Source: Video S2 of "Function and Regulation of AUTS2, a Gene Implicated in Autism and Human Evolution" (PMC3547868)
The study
The authors inject antisense morpholinos into one-cell zebrafish embryos to knock down auts2, a gene linked to autism and other neurological conditions, and examine development, neurons and behaviour. Separately, they test human AUTS2 noncoding sequences for enhancer activity in zebrafish and mice.

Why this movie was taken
It is part of the behavioural description of knockdown fish. A group of zebrafish at 48 hours post fertilization (hpf), injected with a morpholino against the splice junction between auts2 intron 2 and exon 3, lies in a dish and is gently prodded with a pipette tip. A companion movie (Video S1) shows fish injected with a control morpholino, a 5-base mismatch of a second, translation-blocking auts2 morpholino. Single panel, seen at low magnification; no fluorescent marker is described for this movie. No clock or scale bar is printed; frame interval and scale are not stated, and many frames of the file are repeats.

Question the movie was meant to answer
How do fish injected with the auts2 splice morpholino respond to touch with a pipette tip at 48 hpf?

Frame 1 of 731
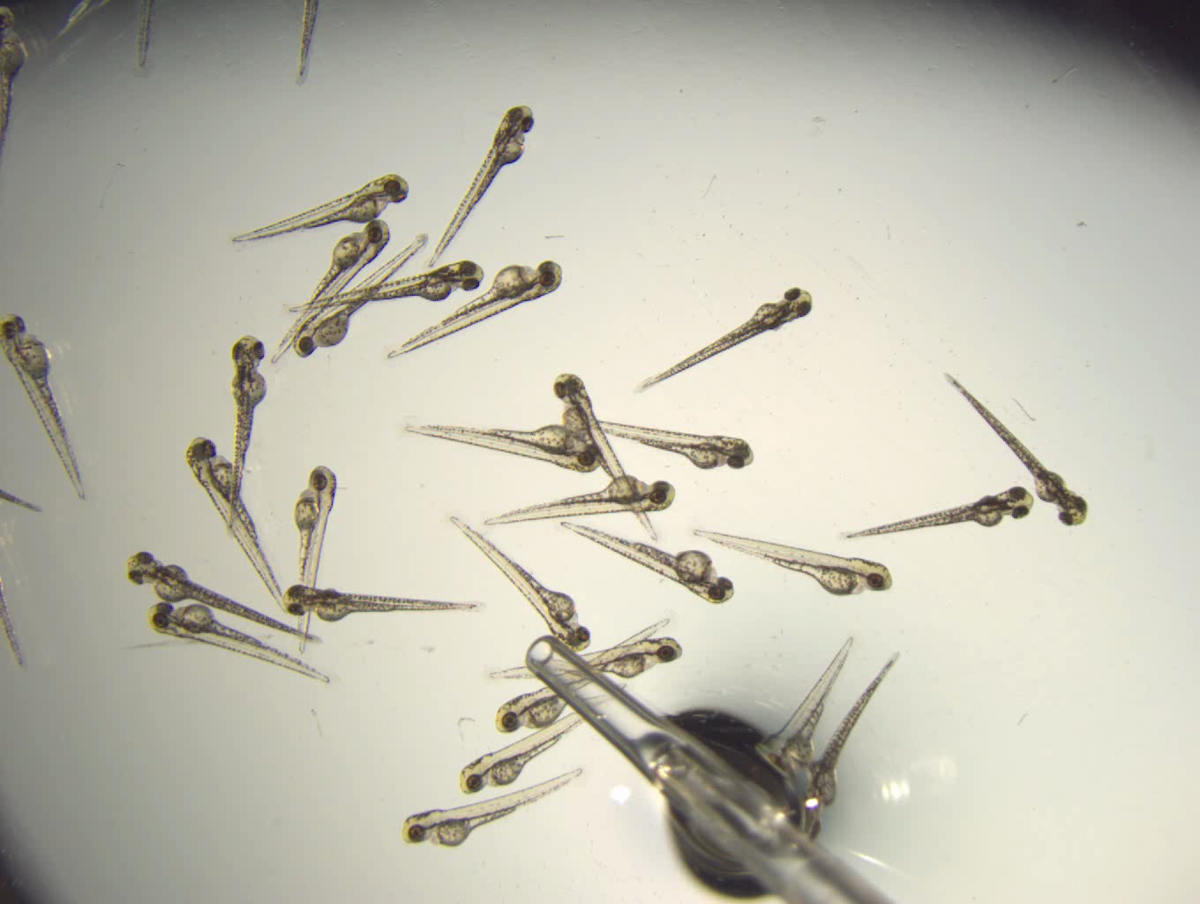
These are roughly thirty zebrafish around hatching age, free of their chorions and resting between bouts of movement, with the touch-escape circuit about to be tested. In normal fish of this age, touch on the head excites trigeminal sensory neurons and touch on the trunk or tail excites Rohon-Beard neurons. These drive hindbrain reticulospinal cells, including the Mauthner cells, and spinal interneurons. Motor neurons then contract the segmented trunk muscle, first on one side in a fast bend and then alternately, so the fish swims away. The splice morpholino should disrupt auts2 RNA processing, and a weak response could arise from a fault at any step: sensory, central, motor or muscular.

The trunks are straight and no fish is caught in a bend, so the axial muscles appear relaxed, though one frame cannot show whether anything is moving. Pigmented eyes, melanophores along the body, and a yolk with its extension show that development has reached about the expected stage without gross body curvature. Many fish lie on their sides, which is common before the swim bladder inflates and does not by itself indicate a defect. Subtle changes in head size cannot be judged without controls. The pipette tip is already among the fish, close to one head, but no response is visible yet.

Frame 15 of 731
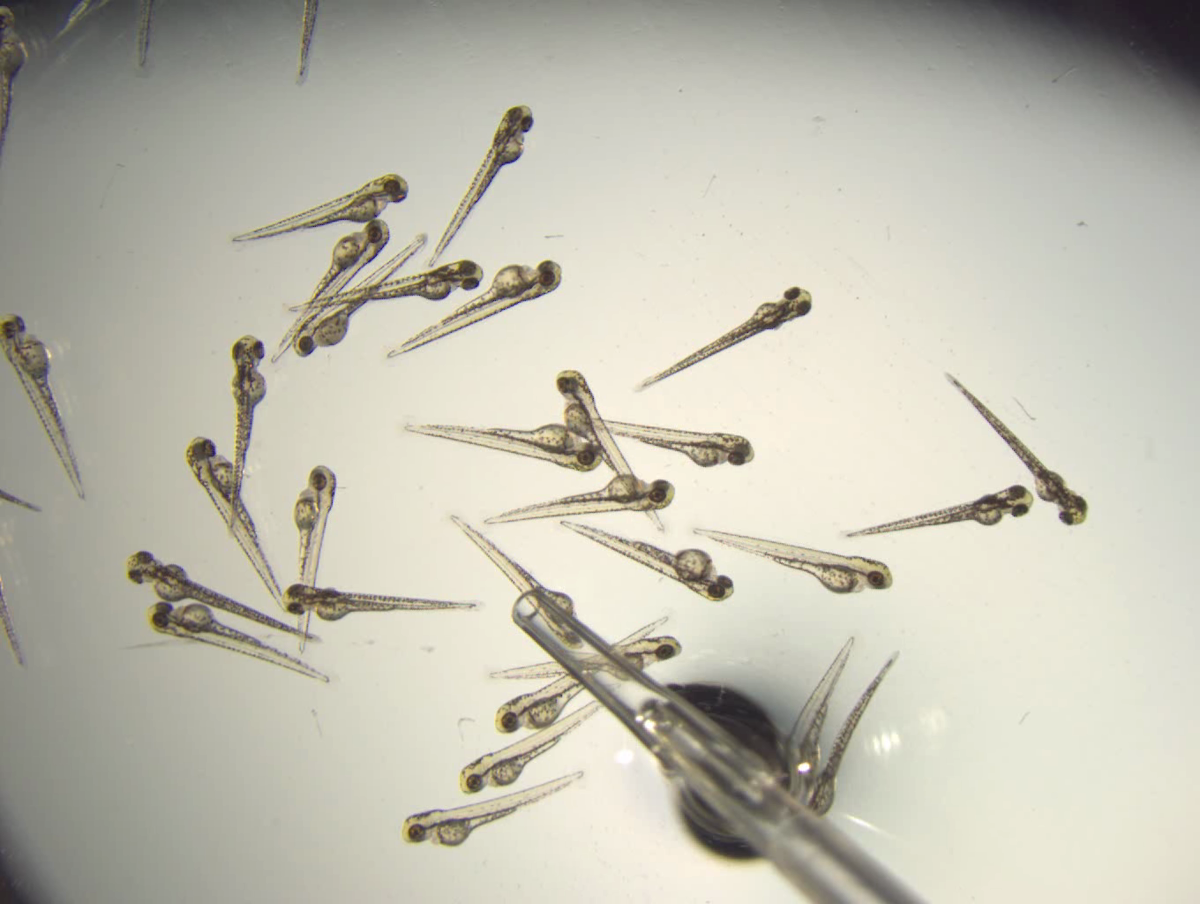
The fish nearest the pipette has not launched an escape, although the tip has moved across its head and yolk. Its trunk stays straight and its tail keeps the same position. In wild-type fish of this age, a touch to the head typically triggers a fast bend and then swimming that carries the fish away. The bend lasts only milliseconds and could fall between frames, but the displacement that follows should still be visible, and there is none.

This does not yet show a failed reflex. The tip may be passing above the fish without pressing on the skin, in which case the trigeminal endings would not have been excited. The other fish also hold their places, apart from a very slight shift in the crossed group nearby, more likely water pushed by the pipette than muscle contraction. The moving water has therefore set off no visible swimming, but firm contact is needed to test the touch circuit.

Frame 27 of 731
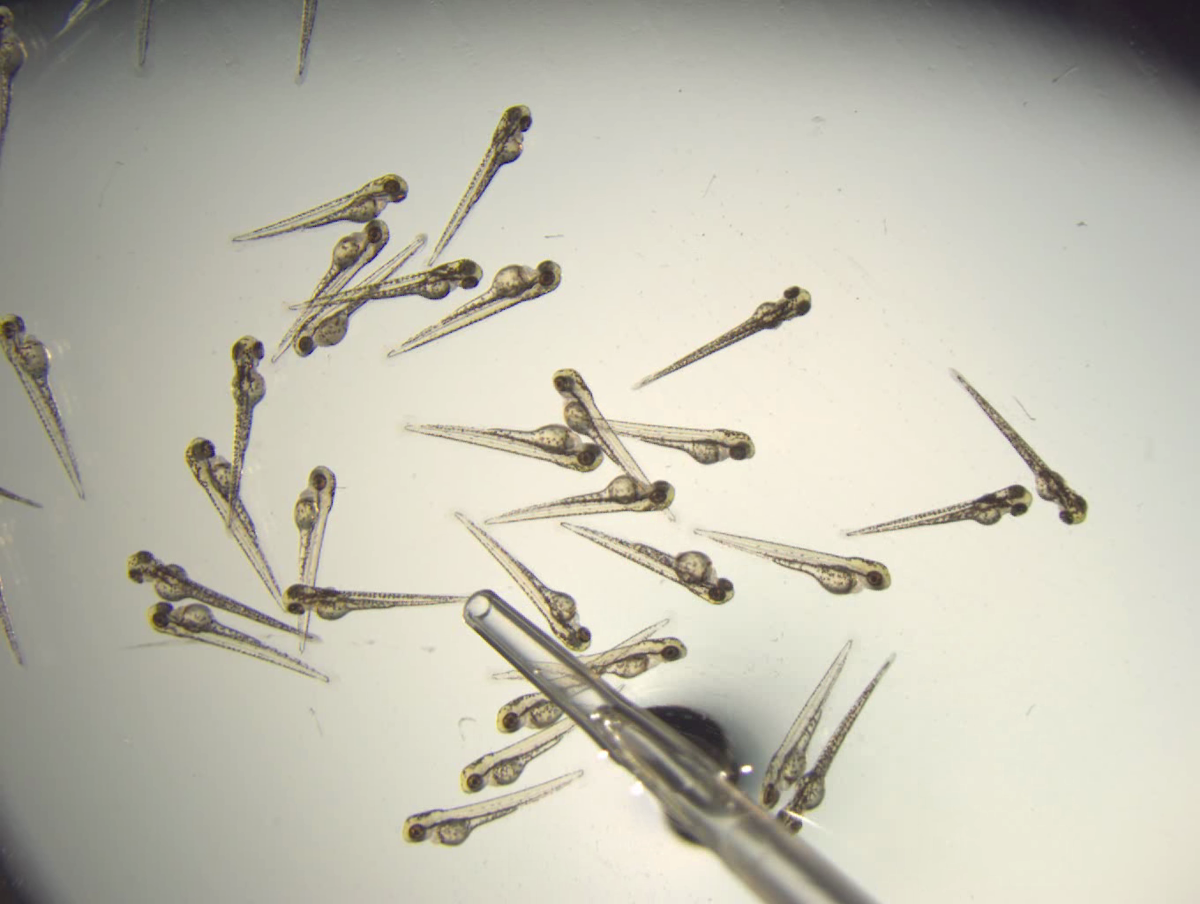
The fish that lay under the pipette still makes no escape. As the tip slides off toward the tail of a neighbour, its head and yolk come back into view with the trunk straight and the body almost exactly where it was. A completed swimming bout would have carried it away, so its motor circuit evidently did not produce one. Whether the trigeminal endings in its skin were pressed at all remains uncertain, so this is not yet proof of a failed reflex.

The tip now lies at the tail end of that neighbour, where firm contact would excite Rohon-Beard neurons, and this fish too shows no bend or displacement so far. One fish in the crossed group has pivoted slightly with its trunk unbent, which fits passive drift in the stirred water better than alternating muscle contraction. The rest of the group stays at rest, with no spontaneous swimming over this interval.

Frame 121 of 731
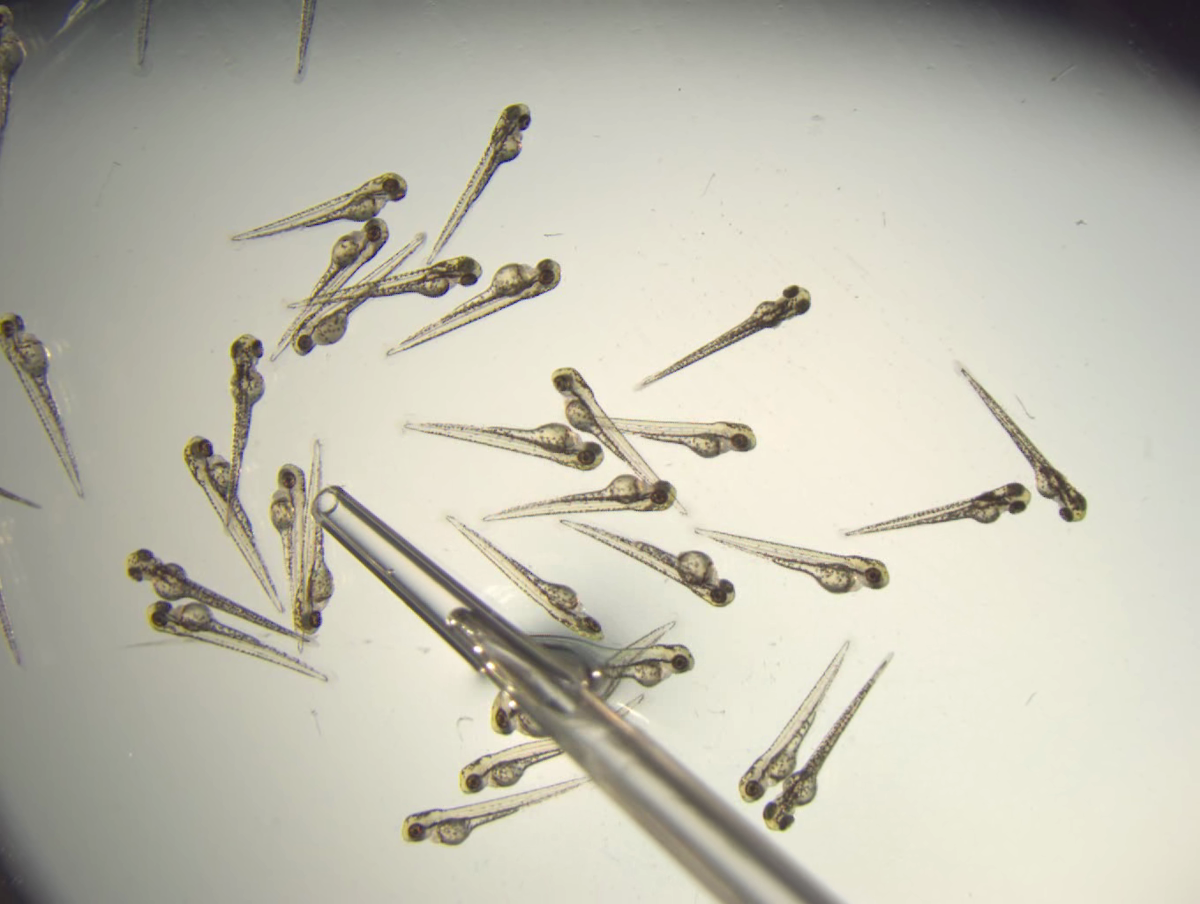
The tail-touched fish now gives the clearest evidence so far of a missing escape: it is pushed through nearly a quarter turn and does not swim away. Its tail stays against the advancing tip and swings only as fast as the pipette moves, while the body pivots near the head until it lies alongside a neighbour, which is nudged aside too. The trunk remains straight throughout, probably held by the stiff notochord, so this is passive rotation rather than a muscle-driven bend.

Unlike the earlier pass over a head, contact here is evident from the displacement. Such a push would be expected to excite Rohon-Beard endings in a normal fish, although a slow push may be a weaker stimulus than a sharp flick. The output is absent, but the movie cannot place the fault in sensory neurons, central relays, motor neurons or muscle. The jostled neighbour and the fish beneath the shaft do not swim off either.

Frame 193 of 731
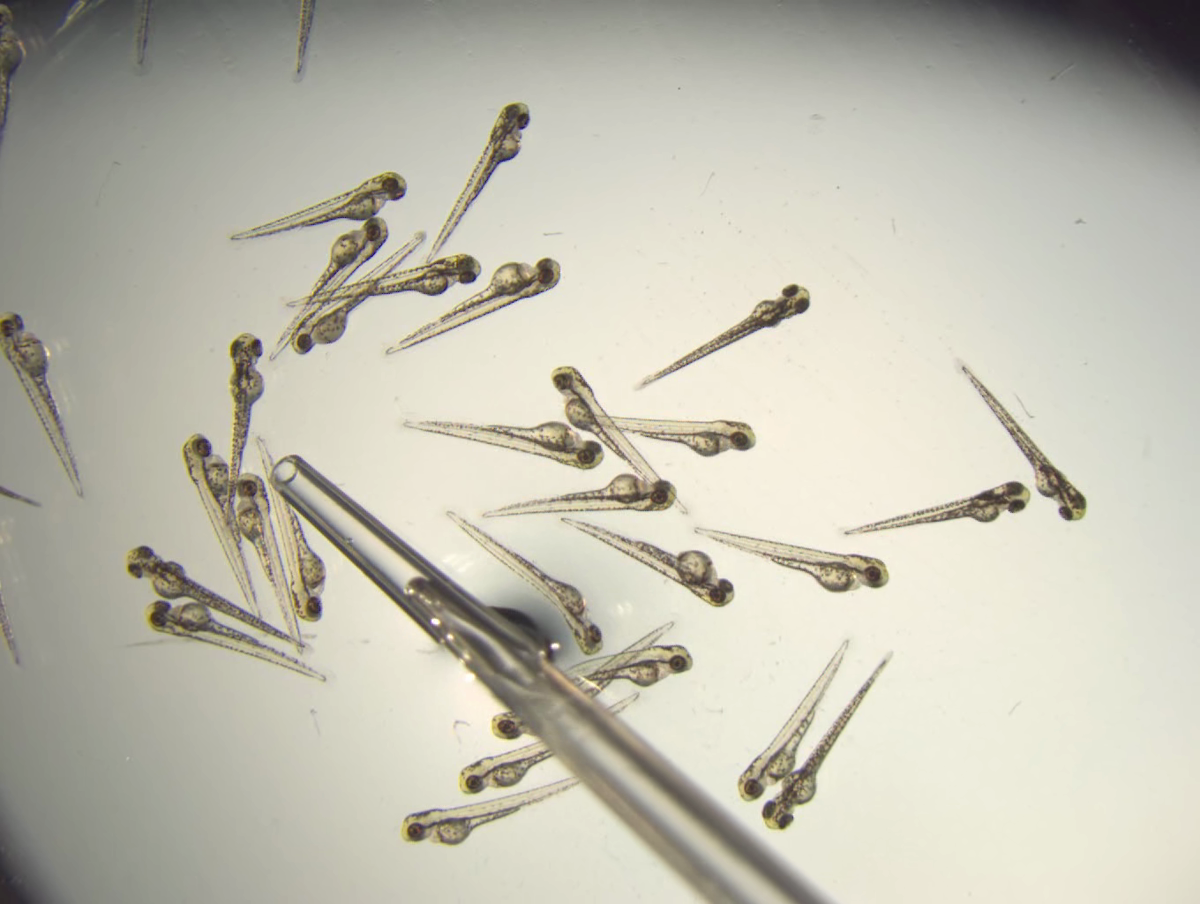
The pushed fish still mounts no escape, and the stimulus now passes through its body to others. As the tip keeps pressing its tail, the fish swings further round and shoves its neighbour sideways against a third fish, whose tail is pushed over a little. All three trunks stay straight, and each fish moves only while the pipette advances. Once the tip stops, they stay pressed together, with neither a delayed bend nor a swimming bout. Repeated frames leave the length of this pause uncertain.

Sustained pressure can adapt touch receptors, so the stillness after the tip stops is weaker evidence than the missing response while the fish were being moved. That silence in three fish in contact makes one unusually unresponsive animal a less likely explanation, though it still does not locate the fault. The slight apparent kink in the fish beside the shaft is probably refraction at the curved water surface, not muscle contraction.

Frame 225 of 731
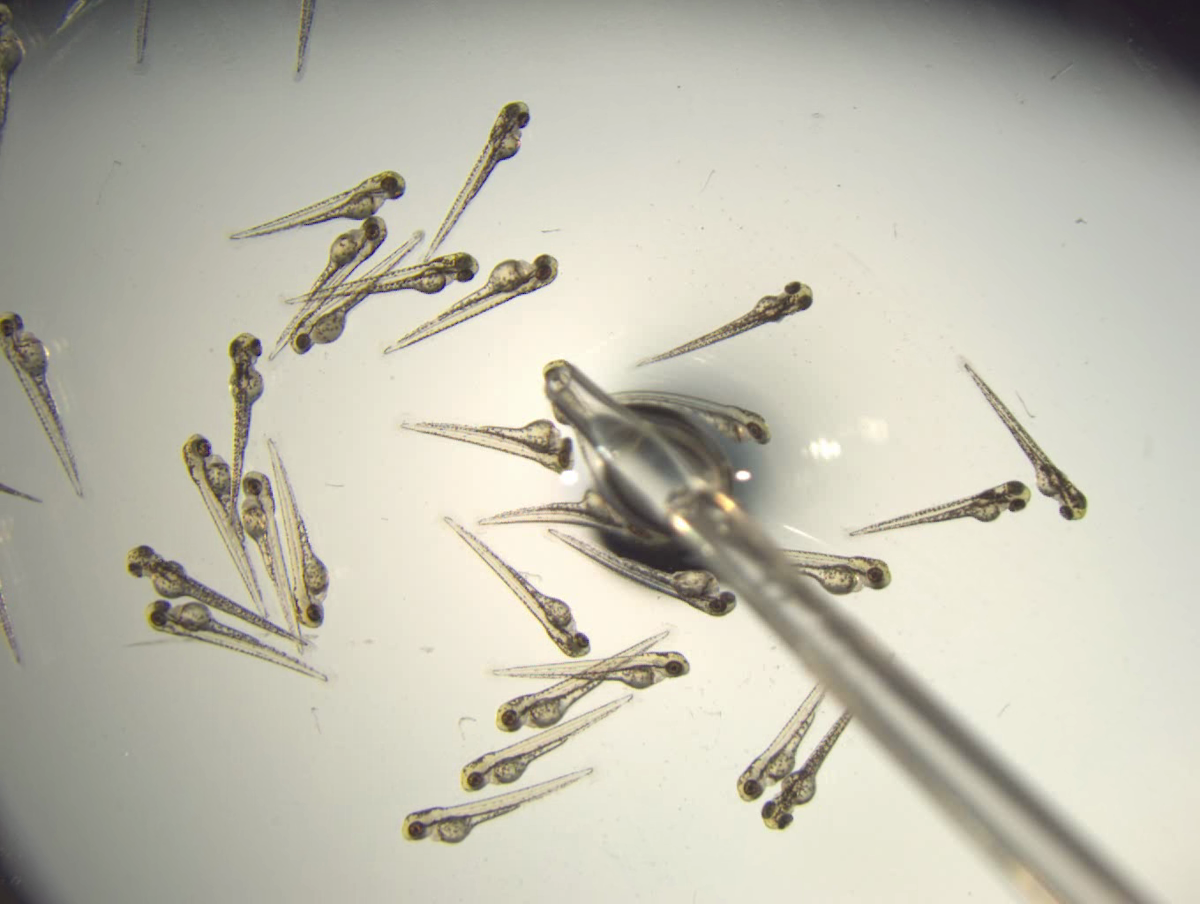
The pushed fish and the neighbours it was pressed against stay where they were left once the pipette lifts away, so releasing the pressure triggers no bend or swimming bout. Their trunks remain straight and side by side, with only slight shifts in spacing. This strengthens the view that the earlier rotation was passive: the tip was not simply pinning down fish that were trying to escape. The fish that lay beneath the shaft also come back into view in nearly their former places.

The pipette now reaches the central crossed group, with its tip over or against one fish's head, where firm contact would excite trigeminal endings. No fish there has swum off, but contact is unproven and that animal is largely hidden, so its response cannot yet be judged. The curved trunks around the tip are refraction at the water surface rather than muscle contraction, because fish passed earlier look straight again in the same place.

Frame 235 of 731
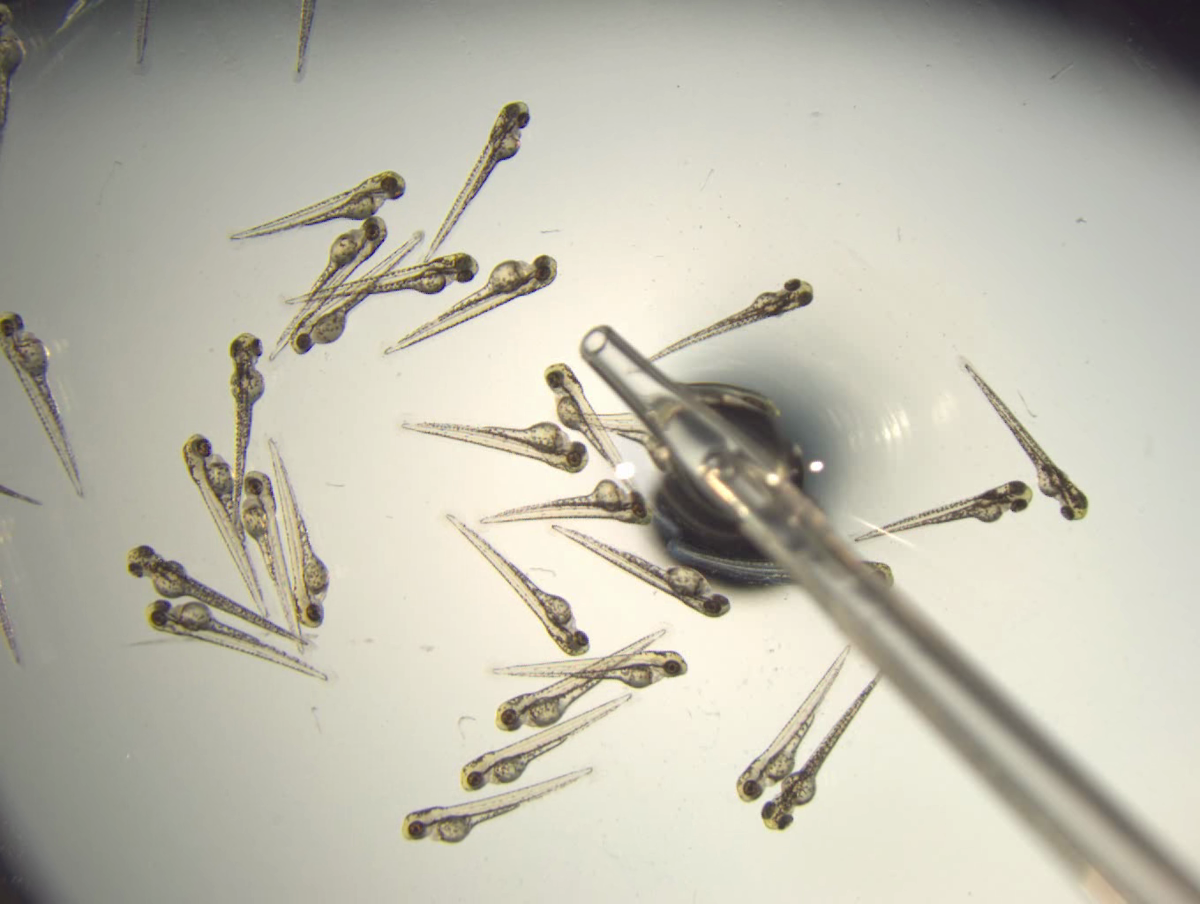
The fish whose head lay beneath the tip has not escaped: as the pipette moves off, its head, yolk and straight trunk come back into view, with the head just where the tip had been. A completed swimming bout would have carried it away, so its hindbrain and spinal motor circuits evidently produced none. Unlike the tail-pushed fish, it shows no displacement to prove contact. The tip may have passed above the skin without exciting trigeminal endings, so this is weaker evidence for a failed reflex.

Its crossed neighbours also hold their places, with no swimming as the tip withdraws. The fish that looked bent beside the shaft is straight again, while another now looks bent where the curved water surface has moved over it, which confirms refraction rather than axial muscle contraction. The tip now sits in open water close to another fish's tail, and that fish has not responded.

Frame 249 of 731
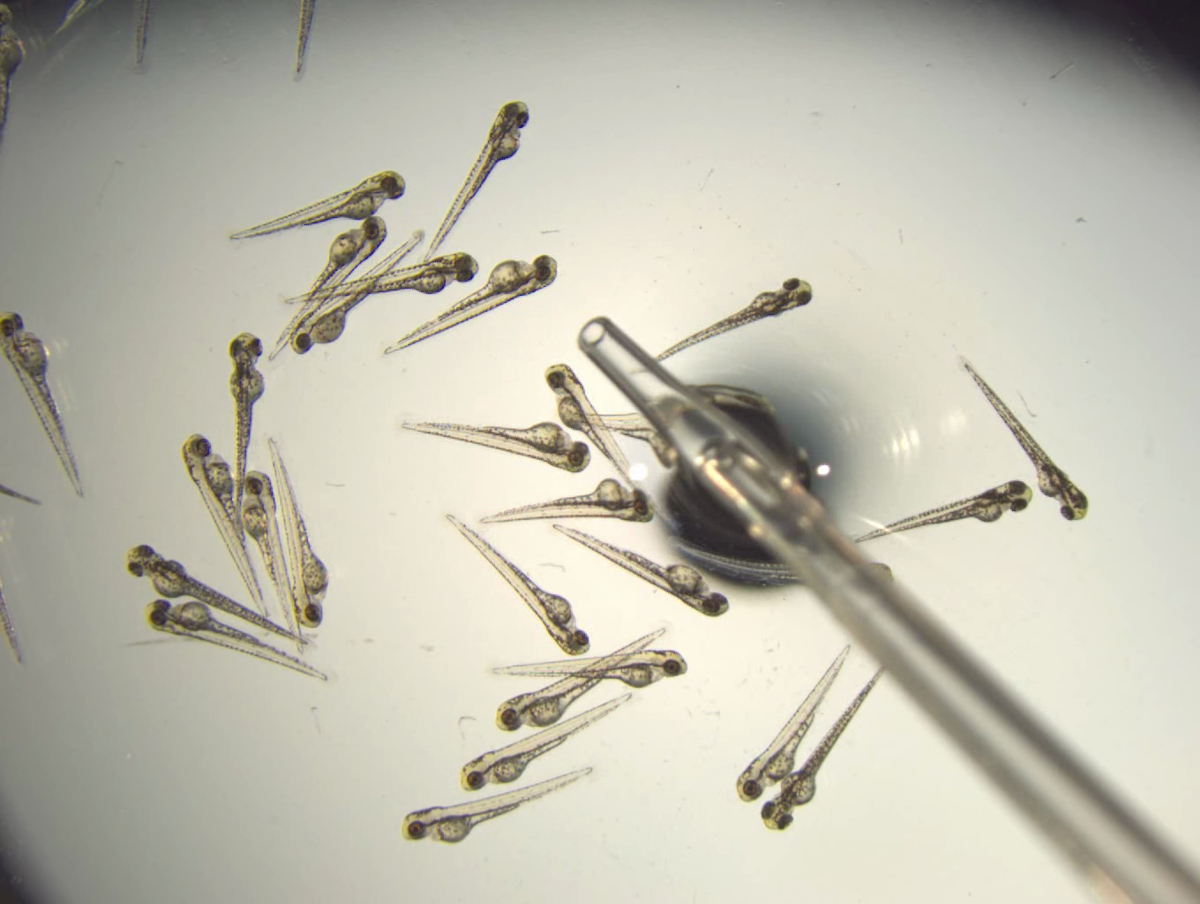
The fish stay at rest and their touch circuits are not being tested, because the pipette shifts only slightly in open water and pushes no animal. The fish whose tail lies beside the shaft keeps its position, as do the central group and the clusters farther away, so no swimming bout has occurred. The fish whose head the tip passed over also shows no late escape, but with contact unproven this adds little.

This stillness is not itself evidence of a defect. In normal zebrafish, the spontaneous coiling of the first day has largely ended by 48 hpf, and the fish spend most of their time motionless unless stimulated. The missing escape during the earlier tail push therefore remains the informative observation. The trunk that looks curved beside the shaft still follows the edge of the distorted water surface, so it gives no sign of muscle contraction.

